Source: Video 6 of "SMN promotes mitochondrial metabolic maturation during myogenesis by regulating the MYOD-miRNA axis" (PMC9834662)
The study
The authors examine what the SMN protein, which is deficient in spinal muscular atrophy (SMA), does during muscle differentiation, using human iPSC-derived myogenic cells, mouse C2C12 cells and muscle stem cells (MuSCs) from neonatal Δ7-SMA model mice.

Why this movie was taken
It is part of a contraction test of cultured myotubes. MuSCs from the tibialis anterior of Δ7-SMA mice were given microRNAs (miR-1 and miR-206) by lentivirus and differentiated into myotubes in 2% horse serum. They were filmed under continuous square-wave electrical stimulation (25 V) with a Sony SI8000 Cell Motion Imaging System. This is the motion analysis version: a single field labelled ROI 0, with a greyscale transmitted-light view in the first frame and a colour motion map in the last. Colour represents motion computed by the software, not a fluorescent marker; no colour key is given, but warmer colours probably mean faster motion. No clock, frame interval or scale bar is given. Companion movies show wild-type and untreated Δ7-SMA myotubes.

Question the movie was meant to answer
How much do miR-treated Δ7-SMA myotubes move under electrical stimulation, where in the field, and when?

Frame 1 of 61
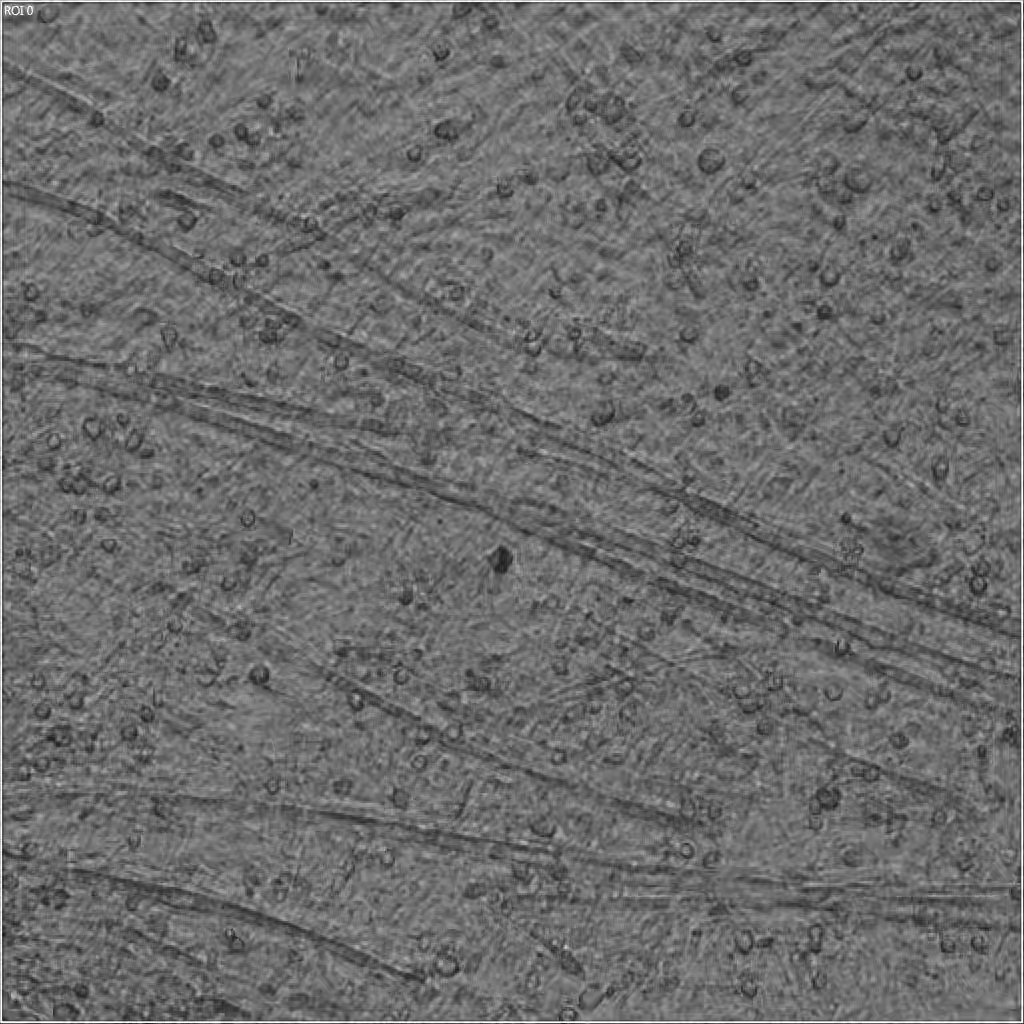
These are myotubes made by fusion of muscle stem cells from SMN-deficient Δ7-SMA mice: long syncytia whose shared cytoplasm fills with sarcomeres as they mature. Normally, a field pulse depolarises the membrane, the voltage sensor Cav1.1 opens RyR1 on the sarcoplasmic reticulum, and released calcium lets myosin pull on actin. SERCA then pumps the calcium back and the tube relaxes, with mitochondria helping to supply ATP for both steps. In other work, miR-1 and miR-206 act downstream of MyoD and promote muscle differentiation, so the test asks whether supplying them gives SMN-deficient tubes a working contractile response.

Fusion has clearly succeeded here. Several slender myotubes lie roughly parallel, some crossing the whole field and others tapering to an end within it, and neighbours run side by side in bundles through the centre. Between them lies a finely textured layer, probably unfused mononucleated cells, dotted with small round bodies that may be loosely attached or dying cells. Sarcomere striations are not resolved in this transmitted-light view, so the shape of the tubes shows differentiation but not contractile competence. A single frame without a motion overlay also cannot tell whether the tubes are resting or already held under tension.

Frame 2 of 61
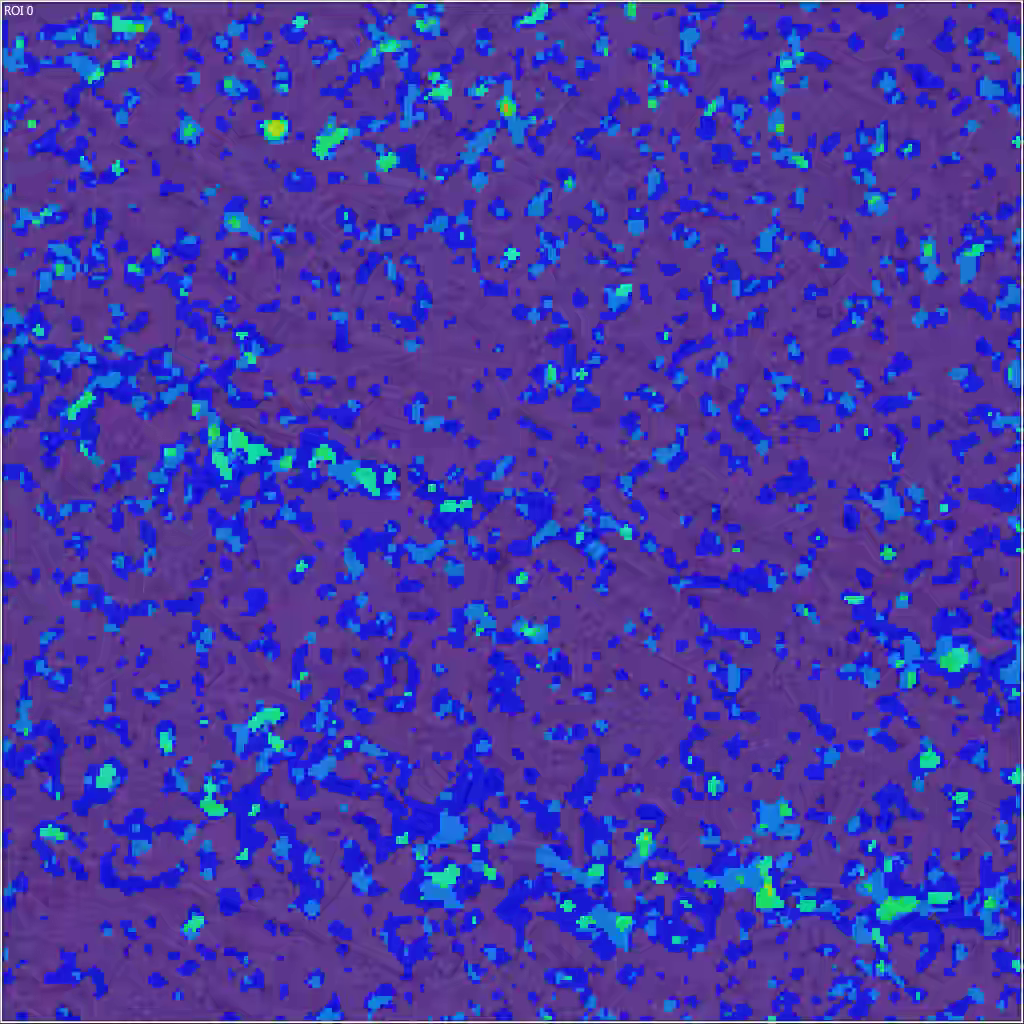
Most of the myotubes are probably between twitches or barely responding at this moment, because the motion map shows no strong movement running the length of any tube. A propagated action potential would normally release calcium along a whole myotube and make it shorten as a unit. Instead, low-speed patches are scattered across tubes and the layer between them alike. This is probably a baseline of measurement noise plus jitter of loosely attached cells; the fastest isolated spot lies among small round bodies, off the main tubes.

Two places stand out modestly. Patches line up beside the lower tube of the central bundle, and along the half of the long lower tube nearer the field edge. These may be weak contraction or relaxation, or neighbouring cells being tugged by it, while the short tube tapering to an end near the bottom stays quiet. One map cannot separate a small twitch from chance clustering; recurrence at the same sites with the pulses would.

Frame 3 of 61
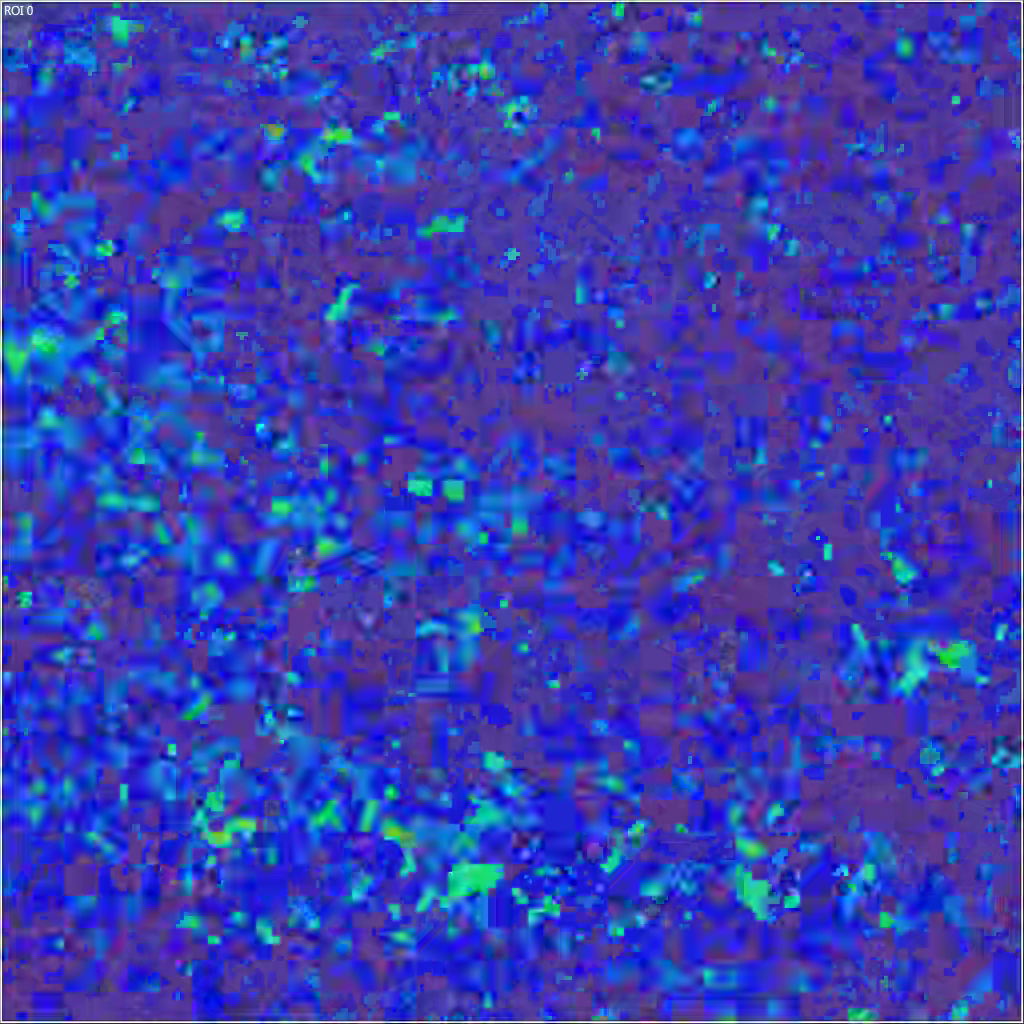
The myotubes still show no clear twitch: slow motion has become more widespread, but no tube stands out along its length as it should if one action potential released calcium throughout it. Motion now covers much of one side of the field and the lower region, across tubes and the layer between them alike, and hardly any of it reaches higher speeds. If real, this spread could be the cell layer being passively tugged through shared adhesions by a weak contraction, or a slight shift of the whole culture. However, video compression has smeared this map into blocks, so its extent is unreliable.

The row of patches beside the lower tube of the central bundle has broken up, which could mean a brief weak movement ended but equally fits chance clustering. Patches persist at a few sites around the long lower tube, though its stretch nearest the field edge has quietened. Persistence across two maps, possibly partly carried over by compression, does not yet show pulse-locked contraction.

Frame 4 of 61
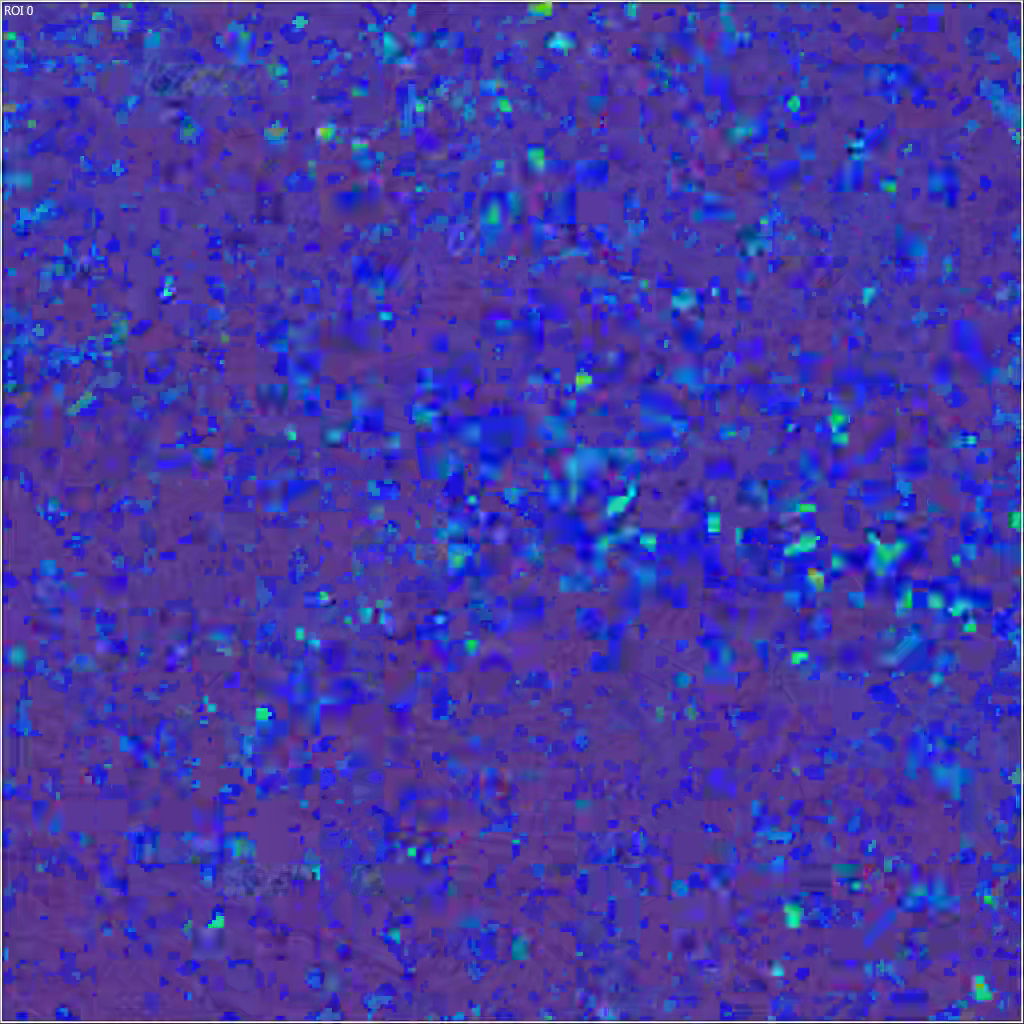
The culture has fallen back towards its quiet baseline, still without a clear twitch in any myotube. The slow motion that covered one side and the lower region has largely gone within a single frame step, including most of the patches around the long lower tube, so their earlier persistence has not held up. Motion that stops this abruptly and together across tubes and the layer between them is unlikely to be independent cell crawling. It fits a brief shift or passive tug of the whole sheet, or a map artefact.

What remains is a loose, broken band of slow to moderate patches from mid-field towards the opposite edge, roughly along the direction of the tubes. This could be a weak local contraction or relaxation, perhaps with calcium release or sarcomere assembly too patchy to move a whole tube. Chance clustering remains possible, and only repetition at this site in step with the pulses would favour contraction.

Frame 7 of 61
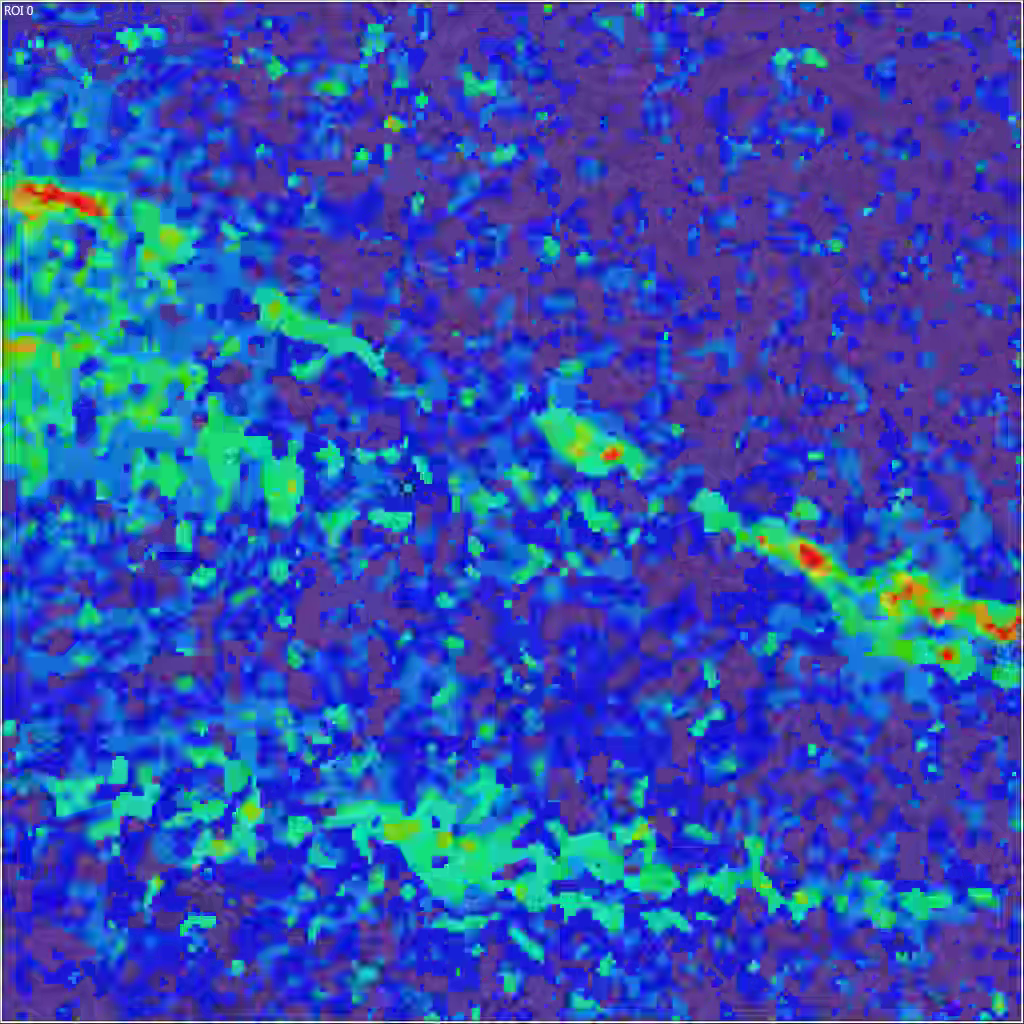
The myotubes now contract: this is the first movement in the film that follows the tubes and stands well above the background. After the loose band of patches faded, weak motion appeared along the lower tube and at one end of the central tubes. Within one more frame step, fast motion filled stretches of the long central line across the field, and the lower tube moved along much of its length more slowly. One corner stayed near baseline, which argues against a shift of the whole dish.

Such near-simultaneous onset fits pulse-triggered calcium release in several tubes, although pulse timing is not shown and speed alone cannot exclude relaxation. The central line moves in segments, fastest towards its ends, perhaps because shortening displaces the ends most, or because sarcomeres and attachments vary along it. The broad slower motion beside its other end lies over a second bundle of tubes, which runs next to the central line and meets it at the opposite end. These tubes are therefore probably moving too, with neighbouring cells tugged along. The fast stretch overlaps the earlier band, making a weak precursor there more plausible, but one burst does not establish a rhythm.

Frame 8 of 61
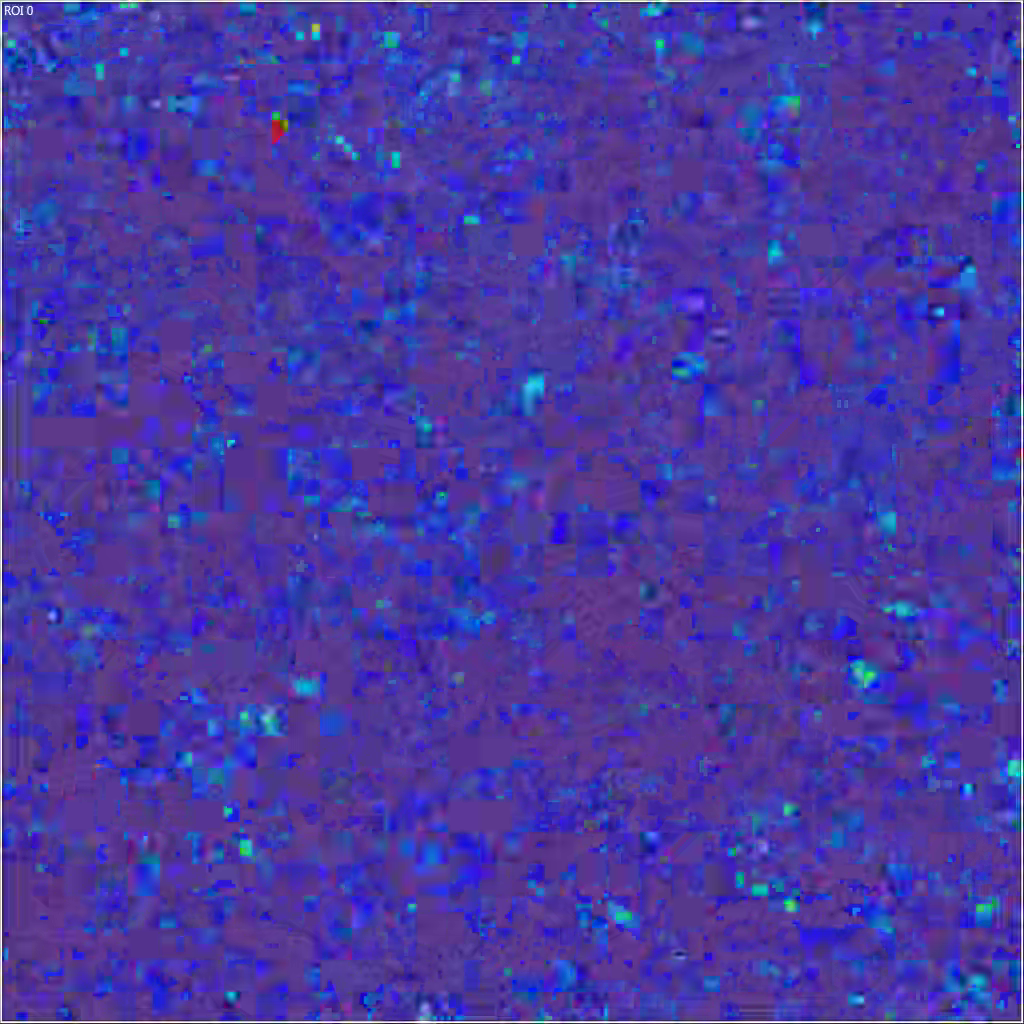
The myotubes have stopped moving together: within one frame step, the central line, the bundle beside it and the lower tube all fall to baseline, with no stretch still moving along its length. A common start and stop in separate tubes suggests a shared trigger, probably the pulse, rather than independent cell movement. The broad motion around the bundle stops too, as it would whether those tubes pulled themselves or were dragged by their neighbours.

Stillness here does not mean relaxation, because the map shows speed, not length. The tubes may be paused at peak shortening, where myosin force balances elastic resistance and calcium is still raised. Alternatively, SERCA may already have cleared the calcium and frame 7 caught the tubes lengthening. A second burst along the same tubes soon afterwards would favour the pause. The one fast spot is tiny, isolated and off the active tubes, so probably noise or a loose cell; block compression could hide slow residual movement.

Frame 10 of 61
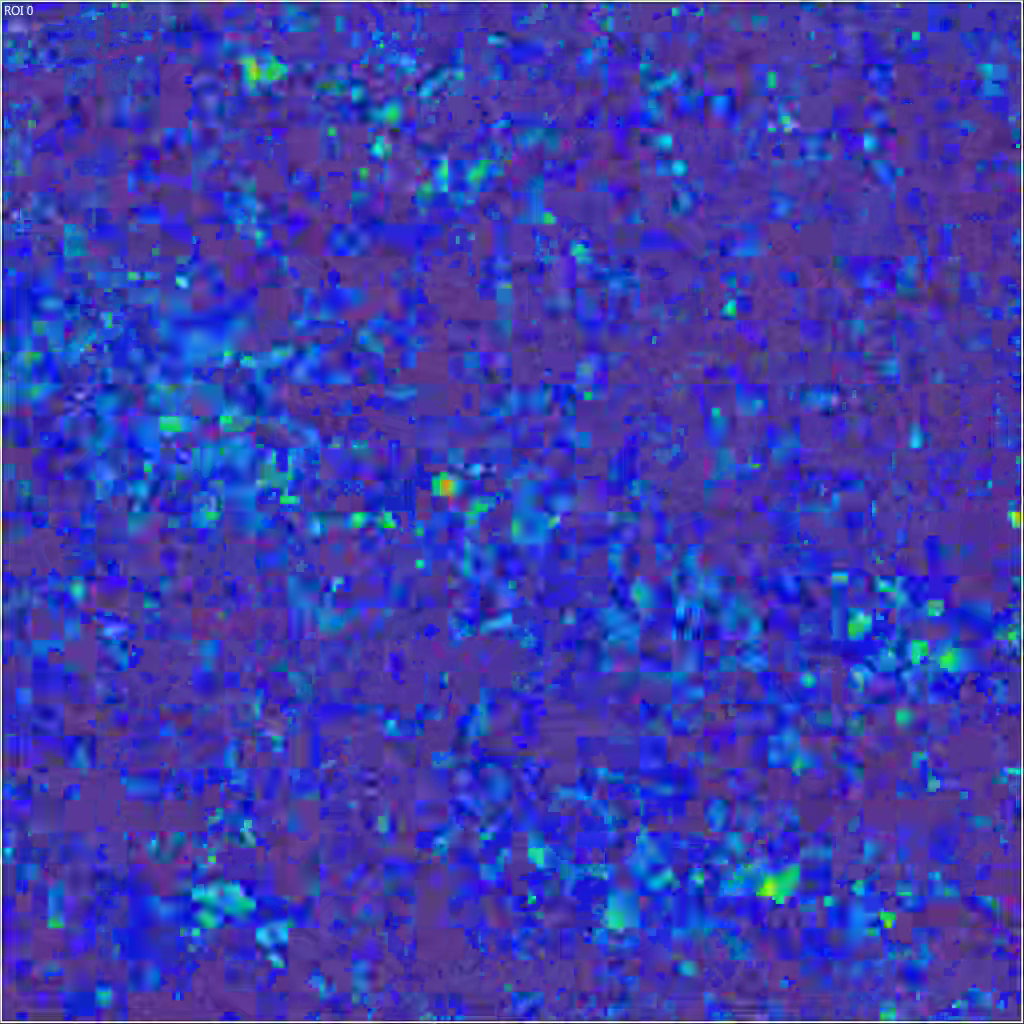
Some of the myotubes probably begin to relax here. After two quiet maps, slower, patchier motion returns along the bundle beside the central line, at the end where the two meet, and around the lower tube. A second movement in tubes that also moved at frame 7 favours the pause suggested at frame 8: they shortened, held briefly, and are now lengthening. The central line, which moved fastest at frame 7, is nearly still away from the shared end. It may have returned between sampled frames, still be held short, or be lengthening too slowly to register.

The lower speed also fits, since calcium release and myosin pull usually start a twitch abruptly, whereas relaxation waits for SERCA to clear calcium and crossbridges to detach before elastic recoil restores length. The broad slow motion around the bundle is probably neighbouring cells springing back, as expected if their adhesions had been stretched.

A weaker second twitch remains possible, because the map gives speed without direction and pulse timing is not shown. A repeating pair, fast then slow in the same tube, would support contraction and relaxation.

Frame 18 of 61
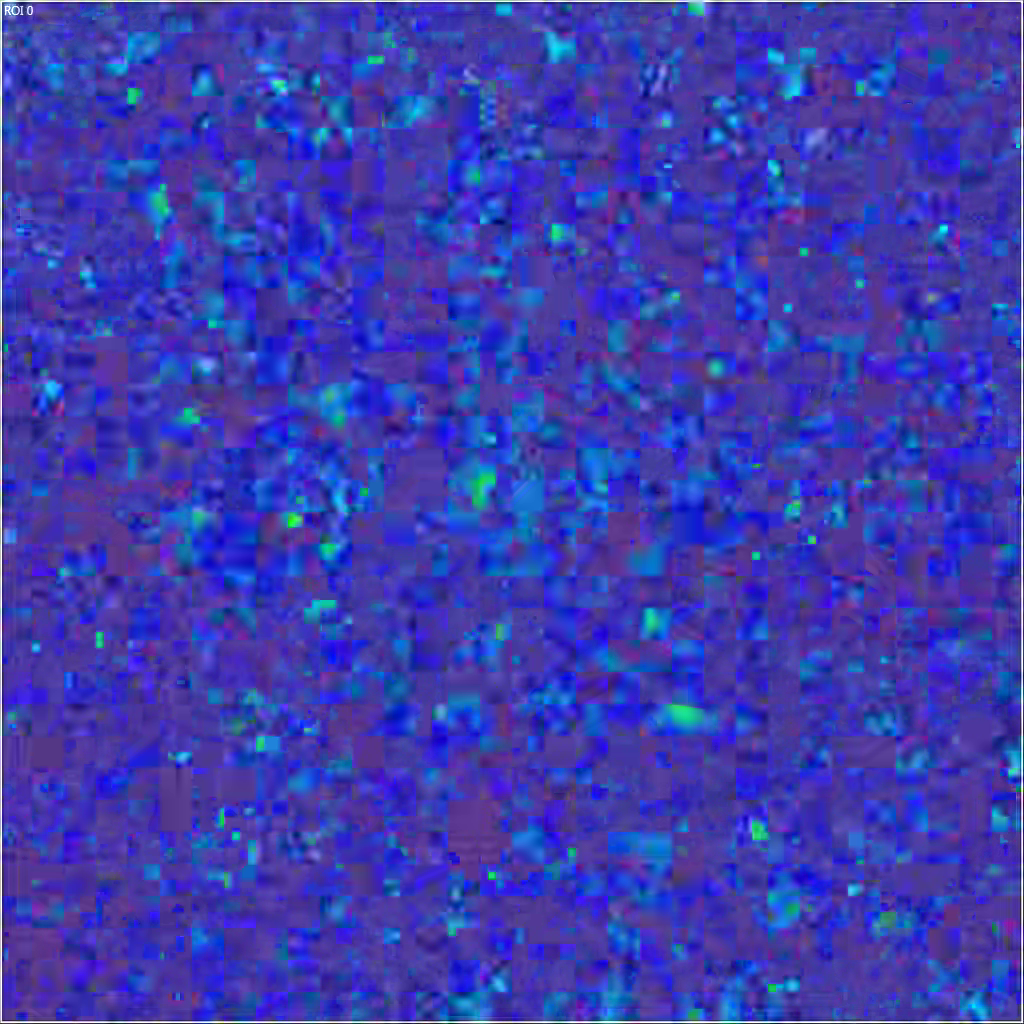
The myotubes move together once in this interval, more weakly than at frame 7, and otherwise rest. After the culture falls quiet at frame 11, moderate motion appears at frame 12 along the bundle beside the central line, at the end they share, and along the nearer half of the lower tube. The central line stays still elsewhere. Separate tubes moving in one frame again suggests a shared pulse, but the cause could be a weak contraction or a further step of relaxation, as SERCA clears calcium in tubes that moved at frame 7.

Brief local motion lingers at the shared end at frame 13 and recurs there at frame 17, when a compact patch at the end of the lower tube moves too. These tube ends are probably settling on loose attachments; calcium release too local to recruit a whole tube would look similar.

By frame 18 those patches have gone, and slow motion spreads across tubes and the layer between them, as at frame 3. This suggests passive movement of the sheet or a compression artefact rather than a twitch.

